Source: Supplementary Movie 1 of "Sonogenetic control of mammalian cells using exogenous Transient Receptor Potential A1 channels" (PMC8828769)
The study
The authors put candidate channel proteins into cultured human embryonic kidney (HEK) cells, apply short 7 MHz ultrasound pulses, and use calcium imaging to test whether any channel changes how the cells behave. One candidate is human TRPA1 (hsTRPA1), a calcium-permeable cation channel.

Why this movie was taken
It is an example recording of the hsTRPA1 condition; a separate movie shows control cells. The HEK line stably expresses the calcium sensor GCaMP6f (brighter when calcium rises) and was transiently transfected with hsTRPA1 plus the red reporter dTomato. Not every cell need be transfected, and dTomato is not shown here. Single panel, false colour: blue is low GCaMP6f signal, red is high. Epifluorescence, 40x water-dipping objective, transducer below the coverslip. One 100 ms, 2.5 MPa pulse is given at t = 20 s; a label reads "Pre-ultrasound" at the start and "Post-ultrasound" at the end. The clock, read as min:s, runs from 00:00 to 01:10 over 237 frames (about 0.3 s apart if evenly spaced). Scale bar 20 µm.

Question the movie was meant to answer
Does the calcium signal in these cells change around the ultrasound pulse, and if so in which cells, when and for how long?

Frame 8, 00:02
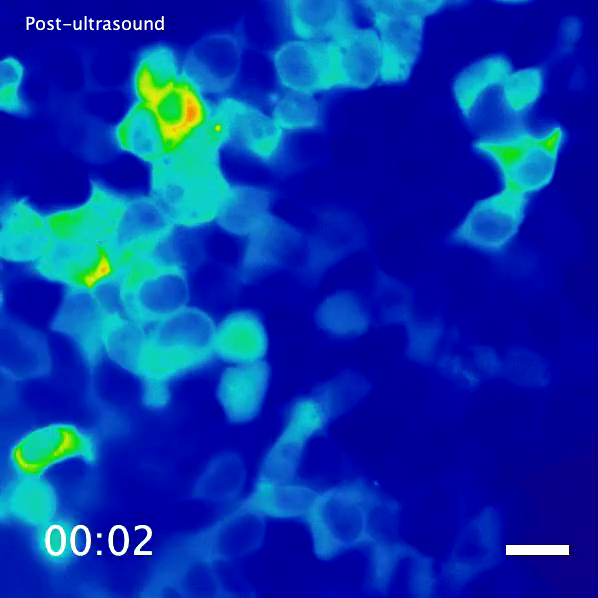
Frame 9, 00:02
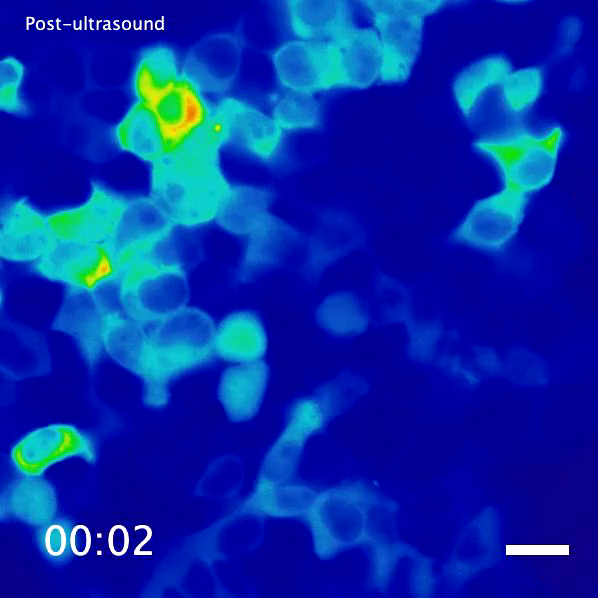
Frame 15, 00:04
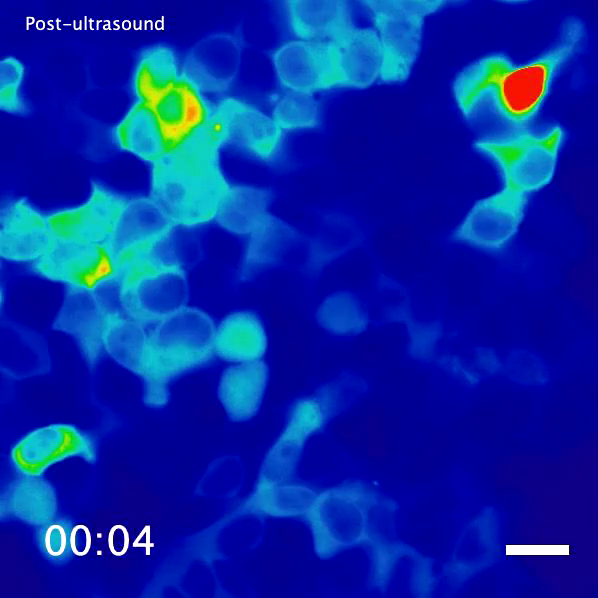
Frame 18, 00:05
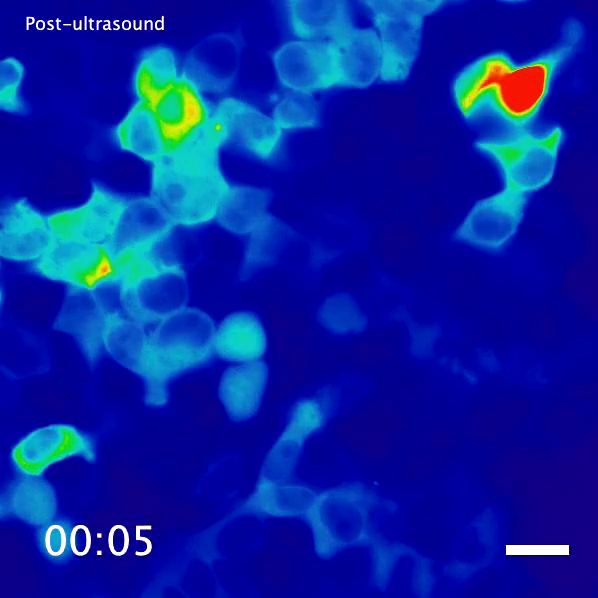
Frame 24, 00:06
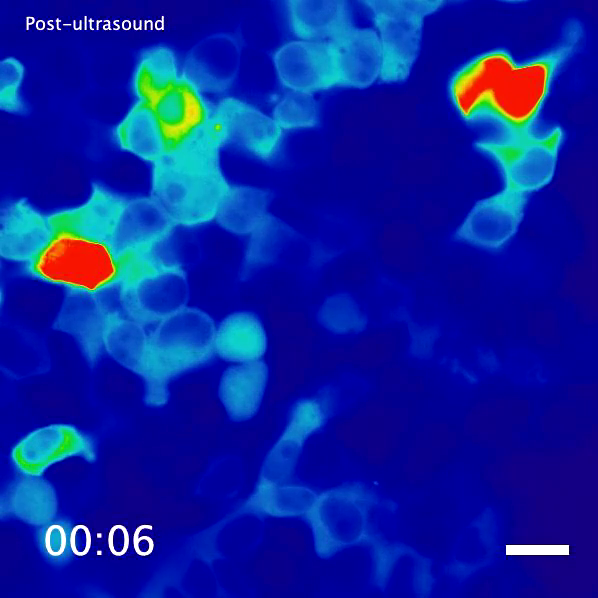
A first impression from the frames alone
The first large calcium response starts in a thin process and travels into the cell body. Seen: GCaMP6f signal rises in the outer process about 0.6 s after the label change, moves inward at roughly 15 µm/s, and saturates the body by 00:04. Buffered calcium spreading by diffusion would slow and blunt, so a regenerative wave is likely. Inference: the thin process is the sensitive site. Its high surface-to-volume ratio lets a small TRPA1 current raise calcium more, and it may be strained more by streaming or radiation force. This would make cell geometry, as well as channel expression, a determinant of which cells respond.

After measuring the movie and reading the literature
Calcium wave crosses process; faint bulb rises first
In one TRPA1 cell a calcium wave really does travel through a thin process into the cell body, but a faint bulb at the process's far end was already brightening before the ultrasound label, and only one of about five responding cells began this way, so process sensitivity to ultrasound is not shown.

The tests that would settle this cannot be run from the movie: there is no pulse trigger, sham pulse, membrane marker or dTomato channel. A pre-label drift test on the control movie was not done. What follows is one cell and its neighbour.

The first strong response, at upper right, was said to begin in a thin process just after the pulse and run into the body, making the process the sensitive part. The travel is real. The process rises in frames 9-13, the body lights from its process-facing corner and saturates by 00:04, and a touching neighbour fills from the contact edge. Speed is 11-26 µm/s.

The start is less clear. A faint bulb beyond the process brightens in frames 1-7, while the label still reads 'Pre-ultrasound'; its trend is the steepest of 2,979 patches. At frame 8 the label changes, floating blobs vanish and focus shifts, so the pulse probably arrived then. The blobs are flat beforehand, ruling out later frames leaking backwards. At a low threshold, times run from bulb to body in order. At higher thresholds the process leads, and the bulb pauses in frames 8-11. So either activity at the bulb spread before the pulse, or a small unrelated drift preceded a larger event in the process. I put these about even. A bright cell that never fired also drifted up slightly.

Is it regenerative? Constant speed fits better than diffusion at two of three measures, equally at the third. Responder 2 spreads steadily at 15 µm/s, though its diffusive value is near the plausible range. Favoured, not proved.

Does geometry decide? Others start in a compact end, at two ends of a broad cell, at a contact edge and at the image border. One process start in about five is no support. Bulb and process may even belong to another cell. The dTomato control shows no such event.

The paper scores whole-cell peaks over 60 s and shows slow sustained traces (S2d); I found no start site or wave in the figures and passages examined. It reports more spontaneous channel activity with TRPA1 (Fig 2d). Edge-to-centre waves in HEK cells after cavitation are published, at about 2.3 µm/s, as are ultrasound-evoked intercellular waves. This is a new case of a known kind, useful mainly as a caution about scoring. Full-rate raw data with a trigger and sham pulses would decide.

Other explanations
(1) First reader's: the process is the ultrasound-sensitive site. For: large rise starts in the outer process 0.3-1 s after the label at 4-8 units. Against: bulb rise before the label; 1 of about 5 responders only. Responder 2 starts at a compact bright cell end, responder 3 rises slowly from two ends of a broad cell from about frame 50-56, the left neighbour starts at a contact edge, responder 4 at a concave corner at the image edge from about frame 170. 15-20%.
(2) Bulb/process is another, thin, dim cell and the spread is between cells (gap junction or ATP). For: dimmer baseline, contact-edge start repeats in the neighbour. Against: process merges smoothly with the body corner. No membrane marker; about 40%, compatible with the best explanation.
(3) Diffusion from one strong influx. For: equal fit at threshold 4; a saturating sensor lets a low-level front outrun diffusion. 40%.
(4) Focus step or display artefact: explains frame 8 in all cells, not rises in frames 2-7 or 9-15; under 5%. It can bias threshold-2 times near frame 8.
(5) Label late, pulse before frame 1-4: blobs and focus step at frame 8 argue against; 15-20%.
(6) Membrane injury: saturation lasting to the end fits; authors' propidium iodide tests at 2.5 MPa were negative, not done on this cell.

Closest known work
Nearest: PMC8058710 (opened): laser cavitation bubbles on Piezo1-knockout HEK293T cells; calcium wave from cell edge to centre at about 2.3 µm/s, read as reaction-diffusion, with ATP/P2X and integrin needed. Same: HEK line, mechanical stimulus, edge-to-centre wave. Left as new: TRPA1 and 7 MHz setting, about 5-10 times faster, passage along a process, and a pre-label rise, each in 1 cell.
PMC7325310 (opened): focused ultrasound gives intercellular calcium waves by ATP/PANX1 in PC-3 cells; mutant PANX1 in HEK gives spontaneous calcium activity before stimulation. Same: cell-to-cell spread, pre-stimulus activity. Differs: channel, long stimulus, no subcellular start site in passages read.
PMC7935492 (abstract only): endothelial TRPA1 starts slow intercellular calcium signals. PMC11649242 (abstract only): local astrocyte events becoming whole-cell surges. PMC8828769 is the source.

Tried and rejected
Frame leakage as source of the early bulb rise: rejected, vanishing blobs flat in frames 1-7. Focus shift as sole cause: rejected, control step is about 2 units and decays while the process keeps rising. Field-wide drift: rejected, most control regions flat before frame 8. A strictly bulb-first wave: not upheld, because it holds at threshold 2 but not at 4 or 8. An early start in responder 2: not claimed; it and a bright cell that never fired also drift up before the label (30.9 to 33.4; 38.3 to 39.4), so pre-label drift alone need not mean a coming response. Pure diffusion: not rejected. Duplicate frames: none found. Not run: pre-label slope test on Movie 2.

